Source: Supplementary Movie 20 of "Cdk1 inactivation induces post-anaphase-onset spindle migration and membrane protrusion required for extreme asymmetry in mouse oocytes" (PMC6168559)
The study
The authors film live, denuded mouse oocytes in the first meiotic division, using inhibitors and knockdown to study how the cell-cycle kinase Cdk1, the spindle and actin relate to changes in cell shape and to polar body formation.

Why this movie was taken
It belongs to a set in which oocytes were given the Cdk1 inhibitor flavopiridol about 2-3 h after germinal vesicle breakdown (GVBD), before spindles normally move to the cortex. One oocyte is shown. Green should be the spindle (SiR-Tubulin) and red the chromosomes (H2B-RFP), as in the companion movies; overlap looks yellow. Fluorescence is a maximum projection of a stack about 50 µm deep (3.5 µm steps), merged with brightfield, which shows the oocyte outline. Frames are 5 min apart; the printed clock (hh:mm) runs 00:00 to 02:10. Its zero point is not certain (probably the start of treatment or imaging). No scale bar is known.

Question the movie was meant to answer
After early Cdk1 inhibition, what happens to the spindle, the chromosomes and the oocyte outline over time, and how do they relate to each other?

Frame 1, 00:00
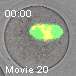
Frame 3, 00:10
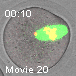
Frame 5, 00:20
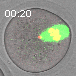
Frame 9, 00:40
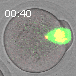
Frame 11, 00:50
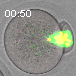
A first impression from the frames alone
The cortex deforms in three successive pulses at one site, spaced by roughly 40-50 min. Seen: the outline is most deformed as a cone near 00:10, as a bounded lobe at about 00:50-01:05, and as a second lobe at about 01:45. It relaxes near 00:20-00:25, 01:25 and 02:10. The notes treat these as a paused contraction plus two lobes, but together they could be one repeated process. Known: RhoA-actomyosin cortex is excitable in other oocytes and embryos, usually with shorter periods. Inference: with Cdk1 low and no stable furrow, the cortex near chromatin may fire repeatedly. Three unequal events in one cell cannot establish a rhythm, and rotation could exaggerate the third.

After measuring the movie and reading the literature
A shrinking oocyte bulge swells once more
In one drug-treated mouse egg cell, the bulge that should have become a polar body shrank and narrowed, swelled again at the same place while its spindle was collapsing, and then vanished; this is one bulge with one re-swelling, not a proven three-beat rhythm.

First, what could not be tested: rotation during the regrowth, the force behind it, and whether other oocytes do it. The claim rests on one cell.

This oocyte was treated with flavopiridol from 2 h after GVBD. The paper uses it to show that a polar-body protrusion recedes when the spindle collapses. The first reader saw three pulses.

The outline does lose roundness three times, near 10, 65 and 105 min. The first time is not a separate protrusion: one flank flattens and rounds up again, the tip slips back by less than a pixel, and the spindle then carries it onward. I read the cone and first lobe as one protrusion with a pause.

The shrink and regrowth of the lobe are clear in this projection. Excess area falls from 143 px² at 50 min to 28 at 85, returns to 127 at 115 and is 10 at 125. Yet the tip retreats little and a small lobe remains at the trough, so the neck may have opened and reclosed.

The order matters. By 95 min the lobe has regained about 60% of its regrowth and the tubulin area is still 465 px. Only then does the signal fall, to 52 px at 105 min, while the lobe stays out; it flattens as some signal returns. So regrowth begins during spindle collapse, not after it, and microtubules may still contribute. Chromosomes move out and back with the lobe; which leads is unknown.

Rolling of the cell is a live rival. Cytoplasm texture argues moderately against it up to 90 min, but matches drop to background during the regrowth.

None of five other movies shows three pulses or a clear regrowth. Intact spindles gave one protrusion, nocodazole plus flavopiridol none (0 of 21 in the paper), nocodazole alone low irregular lobes. The last count speaks against chromatin alone as the driver under flavopiridol.

The paper's figure of this cell omits 1:10-1:30 and marks the 1:50 lobe as receding, though its own panels show a lower outline at 1:35. The re-swelling is therefore visible there but not described. Spindle-independent protrusion near chromatin is known in MII eggs, and small transient ones in the source. What is left as new is modest: one receding protrusion swelled again before it vanished. Reviewing the other three collapsing oocytes, in 3D, would settle whether it recurs.

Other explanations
1. Rotation of lobe 1 out of and back into the brightfield plane, about 20%. For: the chromosomes' withdrawal in x (about 30 to 22 px from centre) would fit a tilt near 40 degrees; texture match falls to 0.18 for 90-105 min and 0.14 for 105-115, at or below unrelated frames (mean 0.16, 95th percentile 0.24). Against: texture matches in place through the loss, 0.38, 0.43 and 0.40 for 75-80, 80-85 and 85-90 min and 0.39 for 70-85; but 75-90 gives only 0.24, so even this is moderate evidence.

2. One persistent lobe whose neck opens and recloses (failed furrow), about 20%. For: the outer edge drops only slightly at 85-90 min while the inner dark line moves from about 27 to 31 px; tip retreat is small; a small lobe always remains. Against: lobe excess area falls about five-fold. It overlaps with the best reading.

3. Repeated firing of one excitable RhoA-actomyosin process, about 7%. For: three roundness dips at one site. Against: the first and second are continuous at the tip, two intervals cannot show a rhythm, and 0 of 5 other movies shows it.

4. Tracing or display artefact, under 5%: the lobes are plain by eye.

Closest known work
Nearest: PMC6168559 (source, opened in part): same oocyte; reports recession after spindle collapse and transient protrusions with chromosomes alone. Left as new: only the re-swelling before final recession, in 1 oocyte.

PMC3179692 (opened): in activated MII mouse eggs, chromatin-associated cap protrusion persists in nocodazole and is blocked by BAPTA, blebbistatin or ML-7. Differs: MII, calcium-activated, no loss and regrowth in the passages read.

PMC8448345 (opened): in anaphase II two chromatin-associated protrusions form and one collapses as its chromatin is internalised. Differs: MII, no second protrusion there in the passages read.

PMC3690527 (opened): a Cdc42-GTP cap over chromosome clusters persists in nocodazole. Differs: cortical signalling, not outline dynamics.

PMC5636809 (abstract only): surface contraction waves in starfish on release from Cdk1 inhibition. Differs: travelling band, another animal.

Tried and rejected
My first submitted version said the bulge regrew after the spindle disappeared. Checking the order in a check shows that most regrowth comes before the large tubulin loss, so I withdrew that.

Two radial tracing methods cut through the lobes and were replaced by the penalised trace in a check. Automatic outlines of Movies 14, 16 and 18 were unreliable, so those movies were judged by eye, plus a kymograph for Movie 14. Movies 10 and 19 were judged by eye only. The texture test for rotation is informative only to about 90 min. Period estimation was not attempted.

